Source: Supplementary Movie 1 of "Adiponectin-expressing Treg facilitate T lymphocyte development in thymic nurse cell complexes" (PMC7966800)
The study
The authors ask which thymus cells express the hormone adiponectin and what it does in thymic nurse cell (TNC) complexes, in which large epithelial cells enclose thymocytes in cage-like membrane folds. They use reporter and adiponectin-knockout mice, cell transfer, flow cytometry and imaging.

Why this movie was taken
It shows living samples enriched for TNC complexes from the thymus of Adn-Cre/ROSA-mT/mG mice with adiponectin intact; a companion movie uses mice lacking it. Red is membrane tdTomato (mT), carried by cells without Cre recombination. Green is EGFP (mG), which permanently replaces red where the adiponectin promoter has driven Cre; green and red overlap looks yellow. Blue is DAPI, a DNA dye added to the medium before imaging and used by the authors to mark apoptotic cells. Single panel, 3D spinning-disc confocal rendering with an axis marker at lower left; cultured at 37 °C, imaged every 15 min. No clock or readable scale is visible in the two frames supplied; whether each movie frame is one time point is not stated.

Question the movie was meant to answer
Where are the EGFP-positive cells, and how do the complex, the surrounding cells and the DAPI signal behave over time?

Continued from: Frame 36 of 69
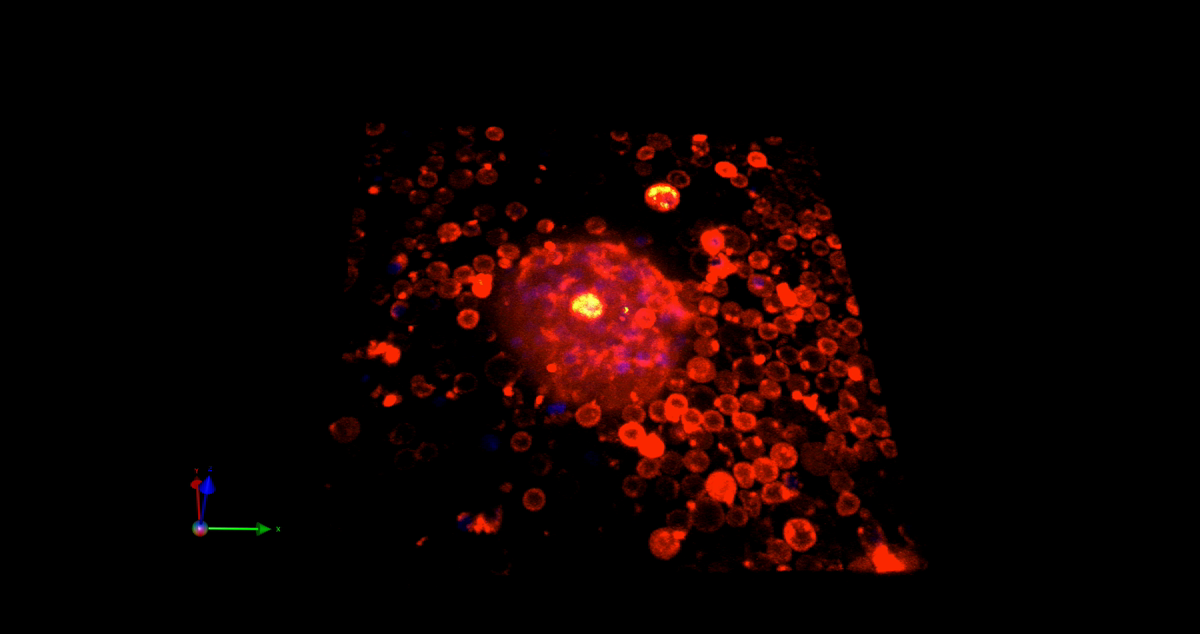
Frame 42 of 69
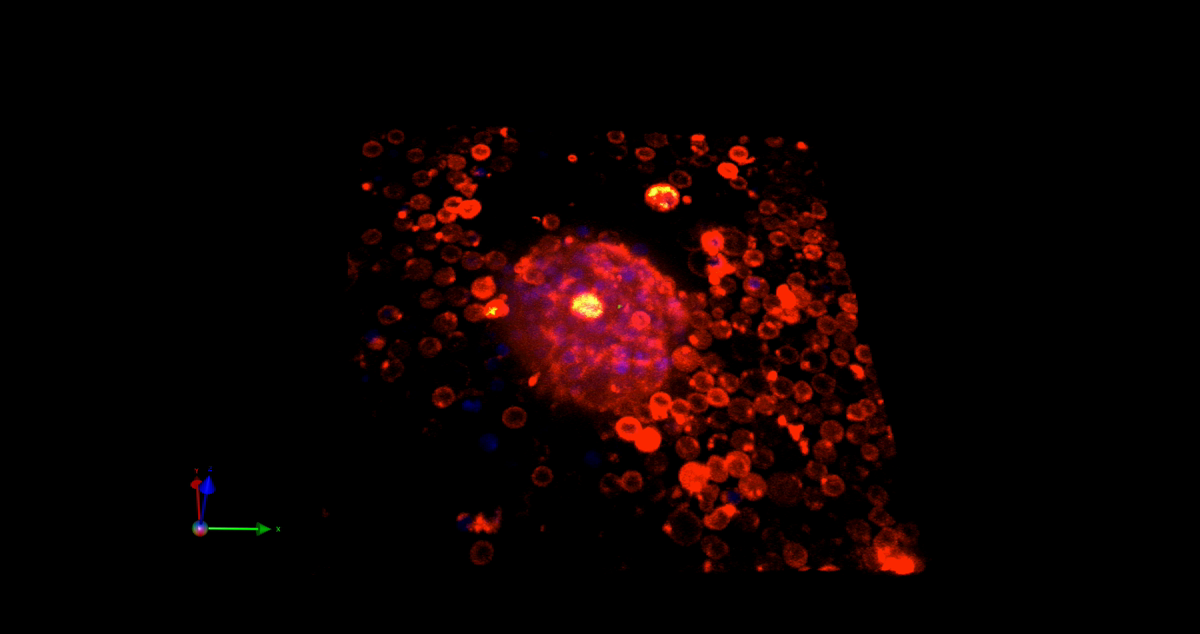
The complex remains anchored, and nucleus-sized DAPI spots now fill most of its outline, with a blurred glow between them where they overlap in depth. The average DAPI signal rises by about half, while the empty medium stays dark, so dye background explains little of it. Most of the complex's visible cells are probably becoming permeable; dying thymocytes still cannot be told from epithelium, though the size and number of the spots fit thymocytes.

A tdTomato-bright cell near the complex's margin shows a small EGFP patch from about frame 37 and shifts about one and a half cell widths along the edge. It could be a partly labelled cell turning into view or an adherent fragment, so new recombination is only one possibility. The large EGFP-positive cell stays put, its DAPI now hard to separate from its neighbours'.

The round cell over the complex keeps its place and ring while others drift, favouring attachment, though not proving enclosure. The DAPI-marked body at the margin appears to leave, confirming weak contact. In the crowd, cells and a DAPI-marked body move toward the complex, while two large outer cells drift away, suggesting locally divergent flow.

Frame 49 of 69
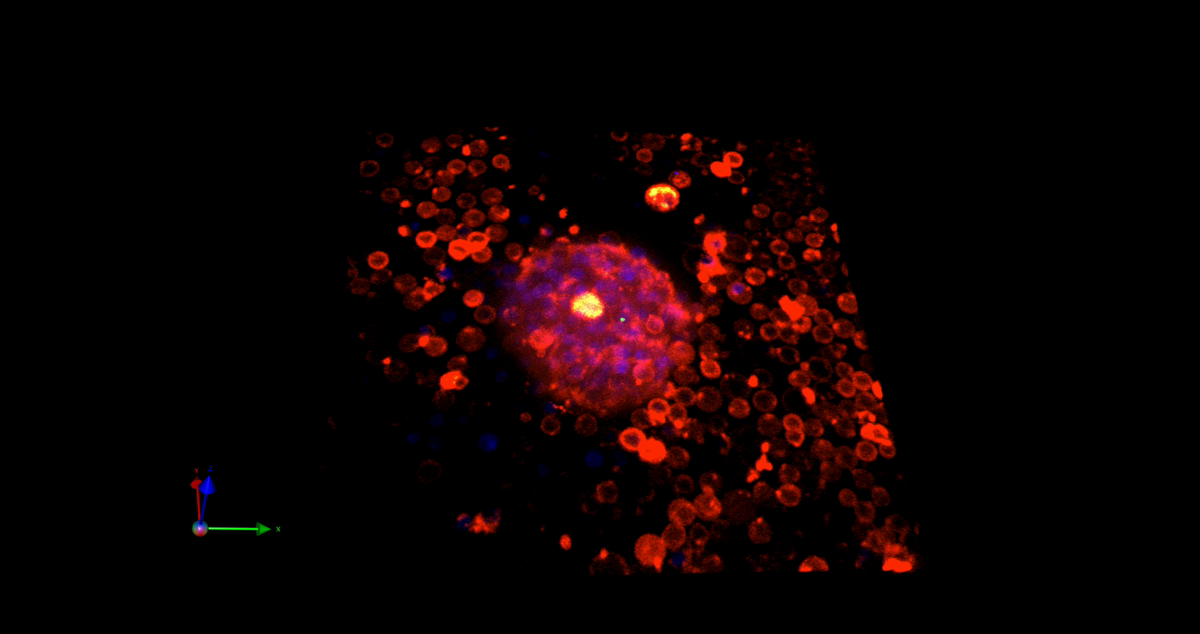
The complex stays anchored while one bright cell moves onto it and its DAPI spots brighten sharply. A round tdTomato-bright cell beside the margin crosses into the outline by about three thymocyte widths, then slows. Its EGFP-patched neighbour instead leaves the edge and its EGFP patch nearly disappears, so that cell was only briefly attached; turning, loss of a fragment or a focus change could explain the fading. Their split favours crawling or selective adhesion for the inward-moving cell, but local flow and passage above or below the complex remain possible, so enclosure is unproven.

The average DAPI signal in the complex rises by more than 40 percent, mainly because established thymocyte-sized spots brighten, with only a few new ones. More DAPI-marked bodies with little tdTomato now also lie around its margin, perhaps dead cells shed from it or stranded there. The large EGFP-positive cell keeps its place, but DAPI all around it prevents any judgement of its own DAPI.

In the crowd, a group of large cells and a DAPI-marked body travel several cell widths away from the complex together, again favouring drift, while the bright pair barely moves.

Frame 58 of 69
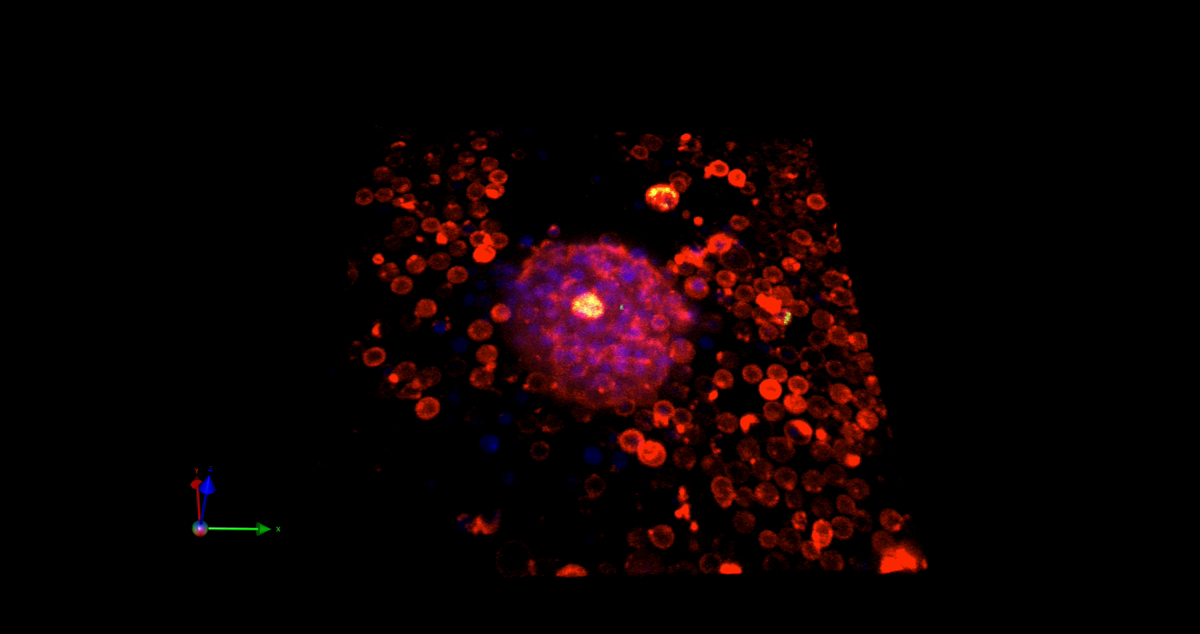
The complex stays anchored while its apparent recruit leaves, and more of the crowd is swept past. The round tdTomato-bright cell that had moved onto the complex slides back toward the margin and is no longer distinguishable inside the outline, so the earlier suggestion of crawling or selective adhesion now looks weak; it probably passed above or below. A smaller ring nearer the opposite flank persists, still the better candidate for attachment.

In the crowd, thymocytes, a debris clump and a large cell with a tdTomato cap over a DAPI-marked interior shift the same general way, as passive transport would produce, while the bright pair beside the complex hardly moves. The cluster containing the ballooned dying cell stretches and swings toward the complex's margin, perhaps pulled by flow.

A speckled EGFP body appears beside a bright outer cluster and becomes clearer. A faint DAPI spot already lay there, so the body is probably a dead cell or fragment turning into view. DAPI in the complex keeps brightening while few new spots appear, as if most visible cells are already permeable. The large EGFP-positive cell stays put, its own DAPI no longer separable from its surroundings.

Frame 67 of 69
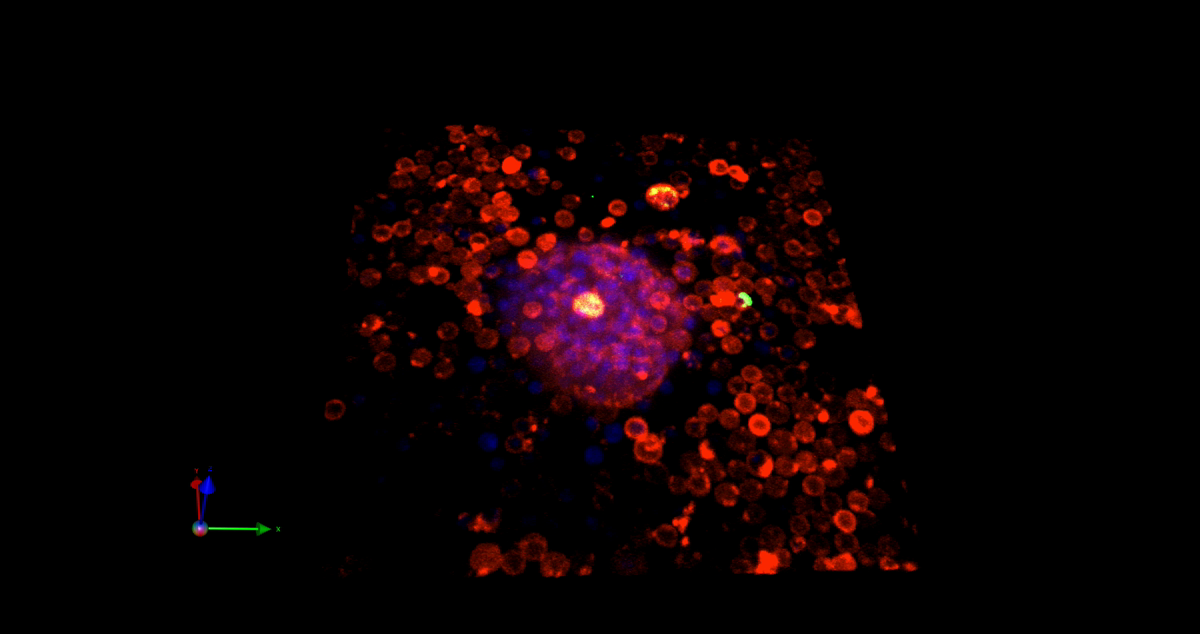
Drift now carries thymocytes over the complex from one flank while pulling the crowd apart on the other. Thymocytes that had lain beside the complex's margin move inside its outline by about one to two cell widths, keeping discrete tdTomato rings. Because several shift together and more follow behind, passive passage above or below is likelier than uptake, though adhesion is possible. A persistent ring near the opposite edge remains the better candidate for attachment.

On that opposite side, the tdTomato-bright cluster and its EGFP body travel about two thymocyte widths toward the complex, while cells farther along move away and a gap opens between them. The EGFP body brightens into a compact crescent that also carries tdTomato and DAPI signal, suggesting a dead recombined cell or an autofluorescent fragment turning into view with the cluster; new adiponectin-promoter activity is not required.

In the anchored complex the number of DAPI spots levels off while their brightness still rises, so most visible cells there are probably membrane-compromised. DAPI-marked bodies also accumulate around its margin, whereas most tdTomato-ringed thymocytes in the crowd stay DAPI-negative. The large EGFP-positive cell's own DAPI cannot be separated from that around it.

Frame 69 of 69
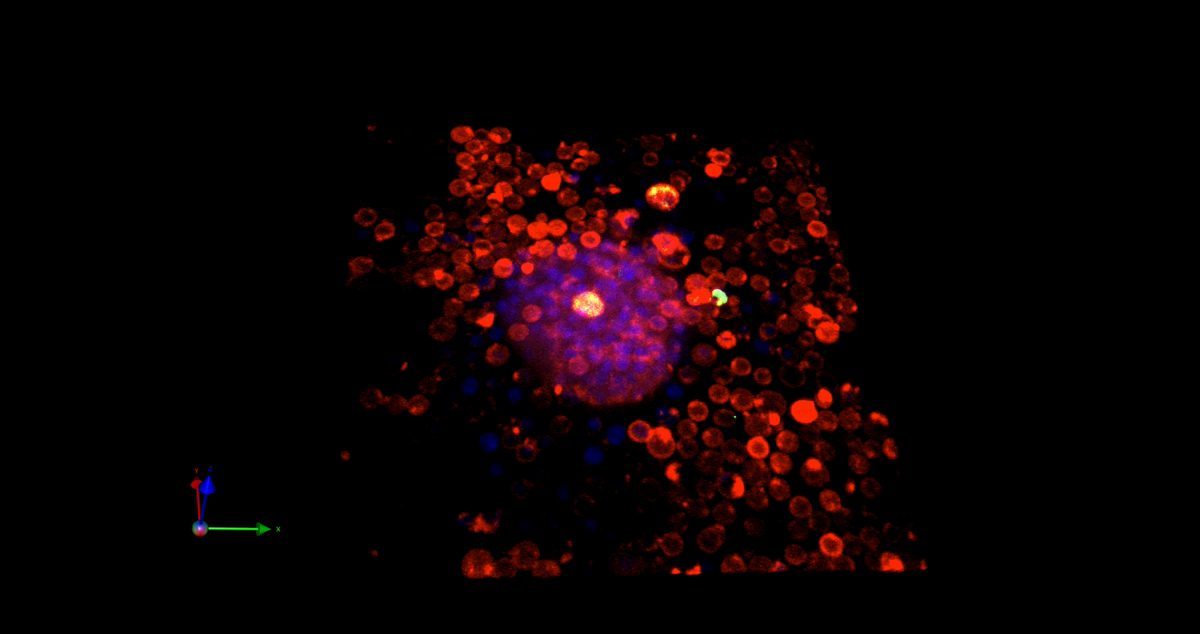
Drift brings outside cells to the complex's margin and partly refills the gap in the crowd, so that separation was temporary. The tdTomato-bright cluster, still carrying its EGFP crescent, moves just over one thymocyte width to the edge. Their shared motion supports physical attachment, without showing uptake. A DAPI-associated, tdTomato-capped cell, probably the ballooned dying one, travels about three cell widths to the same margin, faster at first; that a dying cell arrives too again favours passive transport. Thymocytes on the opposite flank slide along the complex's edge, while a small ring near the far edge persists, so attachment remains possible but enclosure unproven.

The complex ends anchored and densely filled with DAPI spots, consistent with most of its visible cells being membrane-compromised, their type unresolved. Both established EGFP-positive cells keep their places, but persistence does not mean survival: each gained DAPI in the first few frames, and the large one's own DAPI can no longer be told from its surroundings. Linking their early DAPI or the surrounding death to adiponectin needs comparison with adiponectin-deficient complexes.

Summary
Thymic nurse cells enclose immature thymocytes in epithelial folds, a niche that other work links to selection and survival. Here one complex holds its position throughout: frames 1–69, or 17 h if each frame is one 15-min time point. It starts dense with membrane tdTomato and nearly DAPI-free. The large EGFP-positive cell gains a compact DAPI body within frames 2–4, and the outer one gains weaker DAPI. In the rest of the complex about 12 DAPI spots are separable by frame 18, 36 by frame 27, 62 by frame 42 and 78 by frame 67. Each is about the size of a thymocyte nucleus, and they brighten to the end, suggesting many membrane-compromised cells.

Free thymocytes, which become more numerous in view until about frame 29, slide past unevenly. Dead cells travel with them, so passive drift explains most of the movement. Many cells touch or overlap the complex, including one that moved onto it by frame 49 and was no longer distinguishable there by frame 58, but none is shown entering.

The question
The movie answers this partly. One large, compact EGFP-positive cell stays within the complex's outline and another EGFP-positive cell or cluster stays outside (frames 1–69). A smaller EGFP body, overlapping DAPI, appears late beside an outer tdTomato-bright cluster (frames 54–69). The complex remains anchored while surrounding cells drift past. DAPI spreads through the complex from about frame 18 and fills most of it by frame 42. DAPI-marked bodies also gather around its margin late (frames 49–69), while most tdTomato-ringed free thymocytes stay DAPI-negative.

The movie cannot show whether the large EGFP-positive cell is enclosed, what type it is, whether it still makes adiponectin, or which cells die. Other work reports adiponectin-expressing regulatory T cells within nurse cell complexes [PMC10344742], one candidate identity. In the companion movie of adiponectin-deficient cells, DAPI stays almost absent from both the complex and free cells. Because even the shrunken, fragmented free cells there show almost none, a dye or display difference is possible, and one movie per genotype cannot show an effect of adiponectin.

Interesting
1. Both EGFP-positive cells gain DAPI before nearly all others (frames 2–10), yet keep EGFP to the end; the large one's DAPI body then fades by about frame 36. They may be fragile after isolation, or already dying cells. A dead cell overlying the large one would look the same. I am confident of the early signal there, less so for the weaker outer one and for the cause. Test with optical sections, a far-red dead-cell dye and many complexes.

2. DAPI rises far more in the complex than in most free thymocytes (frames 18–69). In a rat nurse-type epithelial line, the apoptotic fraction of adherent thymocytes grew with culture time, through both preferential binding of apoptotic cells and induced death [PMC2276094]. The core may instead lack oxygen, or dye may enter slowly; drift also replaces free cells. Confidence is high for the contrast, low for its cause. Test with a caspase reporter, lineage markers and varied oxygen.

3. Both established EGFP-positive cells coincide with tdTomato signal (frames 1–69). They could be recently recombined, carry neighbours' membrane, or merely overlap tdTomato-bearing cells. Confidence in any one is low. Sort single cells, genotype the reporter locus, and image optical sections with an adiponectin mRNA probe.

